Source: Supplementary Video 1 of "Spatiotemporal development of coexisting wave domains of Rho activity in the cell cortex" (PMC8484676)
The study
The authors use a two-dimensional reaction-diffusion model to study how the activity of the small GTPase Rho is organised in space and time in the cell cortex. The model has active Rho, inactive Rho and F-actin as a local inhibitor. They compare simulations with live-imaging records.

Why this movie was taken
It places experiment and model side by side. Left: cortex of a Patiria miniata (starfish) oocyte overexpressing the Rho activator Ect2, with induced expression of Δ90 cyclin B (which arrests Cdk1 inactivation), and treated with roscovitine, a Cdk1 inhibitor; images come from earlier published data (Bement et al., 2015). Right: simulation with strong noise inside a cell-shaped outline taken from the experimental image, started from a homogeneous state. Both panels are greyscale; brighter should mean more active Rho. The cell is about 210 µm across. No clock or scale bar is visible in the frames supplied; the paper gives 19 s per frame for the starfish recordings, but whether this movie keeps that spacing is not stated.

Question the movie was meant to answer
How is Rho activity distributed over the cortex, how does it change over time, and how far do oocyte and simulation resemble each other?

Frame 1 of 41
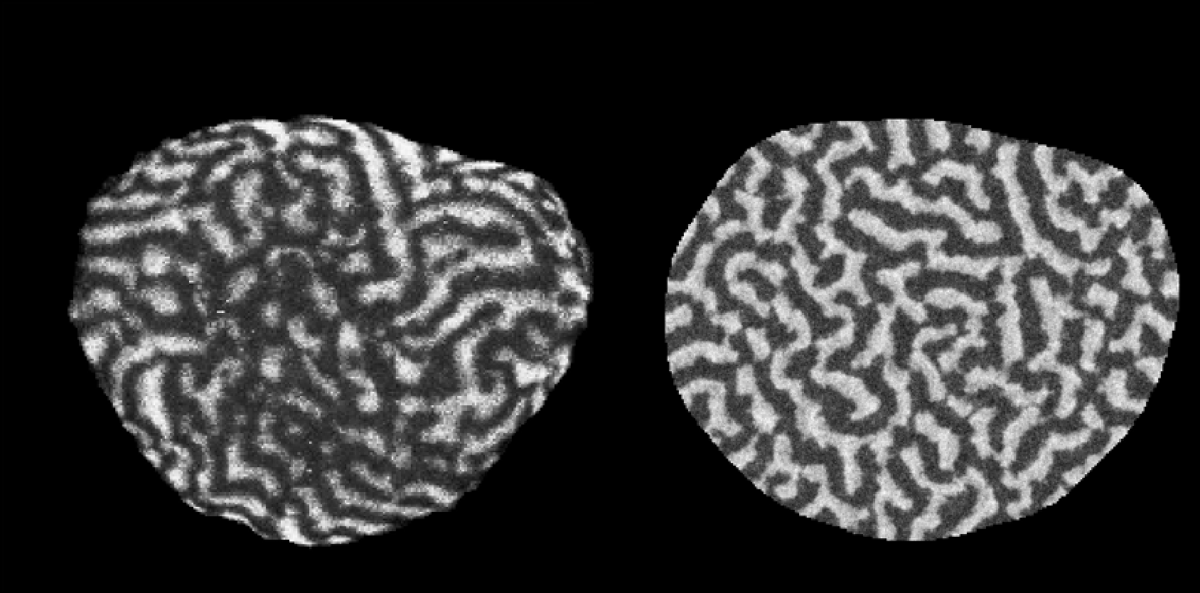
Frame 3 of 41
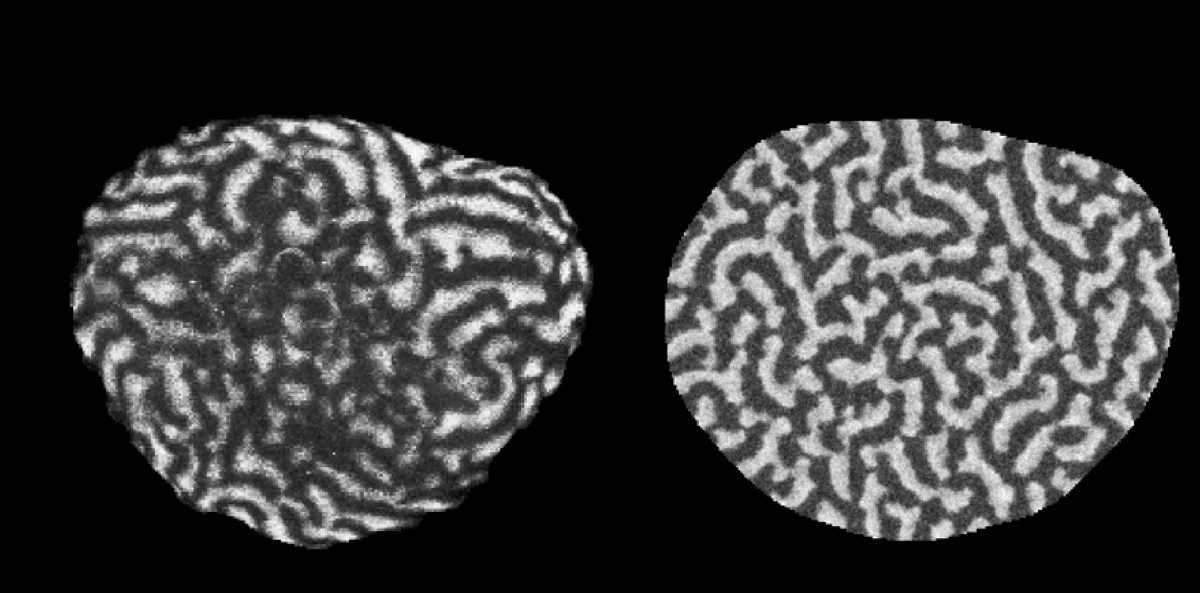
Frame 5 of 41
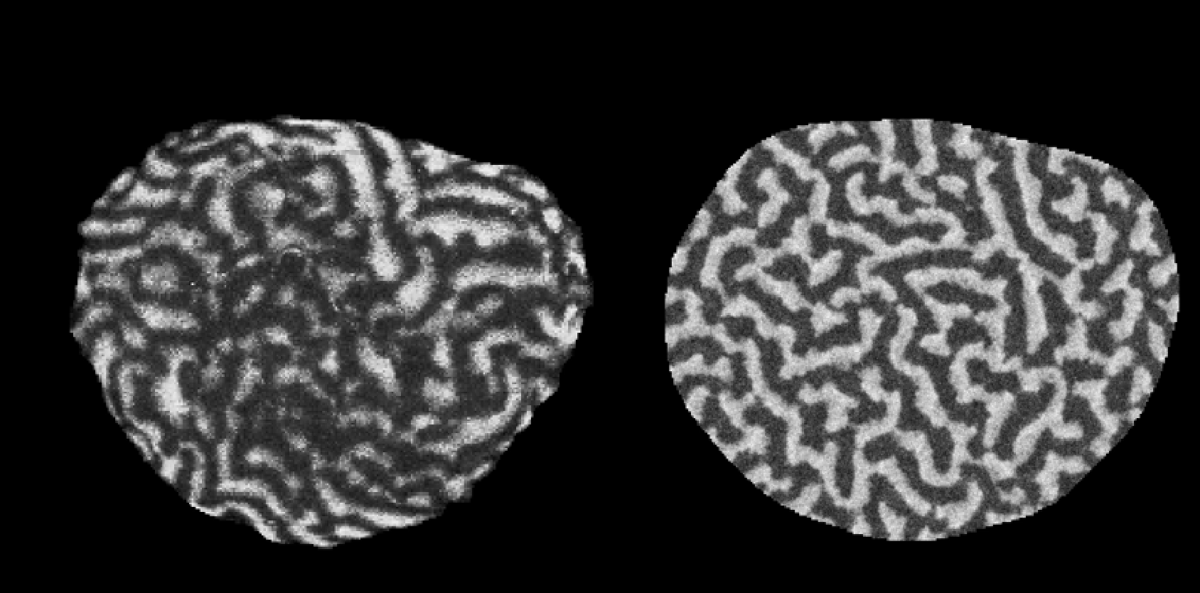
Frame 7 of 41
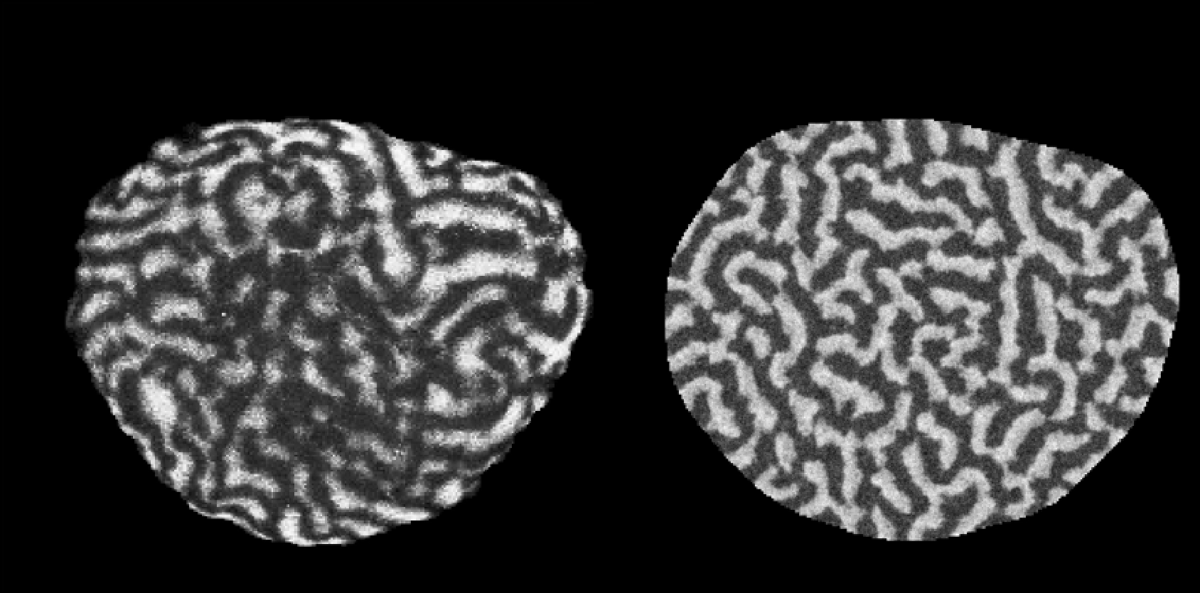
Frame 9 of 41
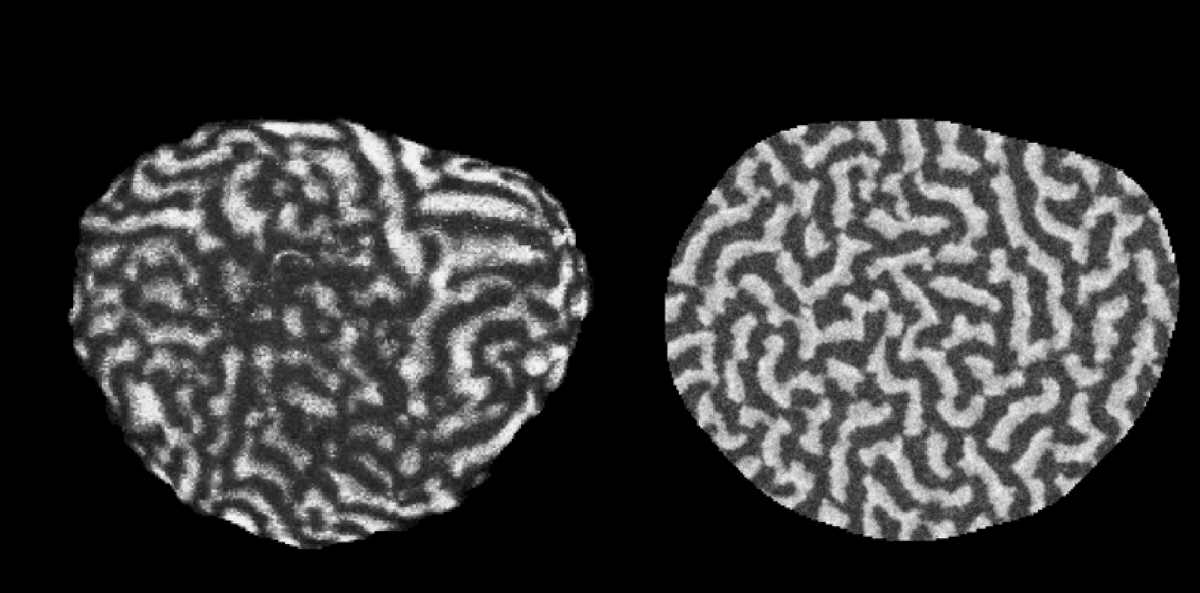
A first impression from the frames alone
A nearly stationary seam separates two wave domains of different orientation. Frames show a narrow quiet line that stays in about the same place for most of the movie. Long bands run parallel to it on the top-source side, and the stacked bands end against it almost at right angles on the right-flank side. Fronts pass through both domains for several cycles but rarely fuse across it, and the long band's free end beside it does not curl into a spiral. In wave media generally, the border between two sources drifts toward the slower one, so a fixed seam would mean that both sources have nearly the same period, or that a cortical inhomogeneity pins it. The notes describe the free end and the stacked bands but not this domain border.

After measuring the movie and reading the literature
A moving border between two Rho wave domains
In the one starfish egg cell filmed, two patches of Rho waves travelling about 65 degrees apart meet along a real border, but the border's middle creeps about one wavelength sideways, and the paper already outlines it as a wave-domain edge.

What cannot be tested comes first: this is 1 seam in 1 oocyte over about six cycles, with no membrane channel and no second starfish movie. Pinning and repetition are therefore open.

The starfish oocyte cortex here is a patchwork of Rho wavetrains. The first reader singled out one join in the upper right and called it a fixed, quiet seam that bands rarely cross.

The join is real. A left train moves at 21° and a right train straight up at 88°. Left bands lie almost parallel to the join and right bands stop on it. In a frame moving with it, intensity falls about 14% and oscillation amplitude by a similar fraction. Since the two trains have different wave-vector components along the join, loose band ends are expected by geometry (inference).

It is not fixed. A classifier that recovers synthetic seams correctly finds the middle moving from about 405 to 460 px, close to one wavelength, and the row average from 423 to 452. Points at y=210 switch from one train's direction to the other's in order as the border passes. Unregistered frames agree. Against this, two stretches, near y=170 and y=270, move little, so partial anchoring is not excluded. Nor is fusion rare: a bright bridge exists in 97% of 35 frames, though crossing is less common than inside the right train (77/131 against 111/124).

So the inference of equal periods or pinning loses its premise. The periods are close (left 6.5-6.7, right 6.0-6.4 frames) and neither clearly equal nor clearly different. I tested two causes of the drift and both failed. The right stack does not decay: it stays the more coherent train, while the left one, which gains ground, loses coherence. Nor does the faster side advance as a rule: at 11 switched patches in this cell it did so in 3, and in the simulation in 6 of 12. The cause of the motion is unknown.

Borders in the simulation panel persist as well as in the oocyte, so persistence alone needs no structural pin.

The source paper is about these domains. Fig 7A shows the same two patches with a line between them, and the text says domains change slowly, compete and do not remain static. Supplementary figures with starfish data could not be displayed; only legends were read.

Verdict: a real domain border, already drawn in the paper; the stationarity claim fails for its middle. What remains new is one border track and a weak lead that period does not choose the winner.

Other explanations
(1) Pinned or partly anchored by a cortical fold or inhomogeneity, about 13%. For: rows y≈165-175 and about 270 move little; the upper end lies near a shoulder in the outline. Against: the middle travels about a wavelength; the static bright line in the minimum projection runs (270,260)-(400,350), off the seam. Not testable without a structural channel.
(2) Fixed because both sources have equal periods, about 3%. For: periods differ by only 5-7%, intervals overlap slightly. Against: the middle is not fixed.
(3) Drift toward the slower source, about 3%. Against: the sign is wrong here (advancing side 6.49, retreating side 6.29 frames), and the shorter-period side advanced in only 3 of 11 patches, which does not differ clearly from chance.
(4) Artefact of cell drift, smoothing or display scaling, about 1%. Against: raw frames give a similar drift, synthetic seams are recovered, and no frame checked is saturated.

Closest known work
Nearest: PMC8484676 (source, opened): same domains, border drawn in Fig 7A, slow change and competition stated. What is left as new is only the track of this one border and the period comparison. PMC9206115 (opened, passages): Rho waves in frog and starfish, phase defects of opposite charge computed from its model, spiral turbulence in Ect2/RGA-3/4 frog oocytes; no tracked border between plane-wave domains in the passages read. PMC4905281 (opened, passages): commentary on Rho excitable waves; the border and defect words searched returned nothing relevant. Bement et al. 2015, origin of the recording, did not appear in the searches and was not read.

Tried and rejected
Right stack decays and is overrun: rejected, it stays coherent. Faster side advances: not supported, 3 of 11. Net defect sign as a seam signature: dropped, a control strip also carries net charge. Static dark line: not distinctive in mean or amplitude maps; the dip shows in the co-moving frame. The steepest-jump tracer was noisy and replaced by a two-direction classifier validated on synthetic seams. One script returned nothing and was rerun; a border-overlap measurement failed and was fixed.

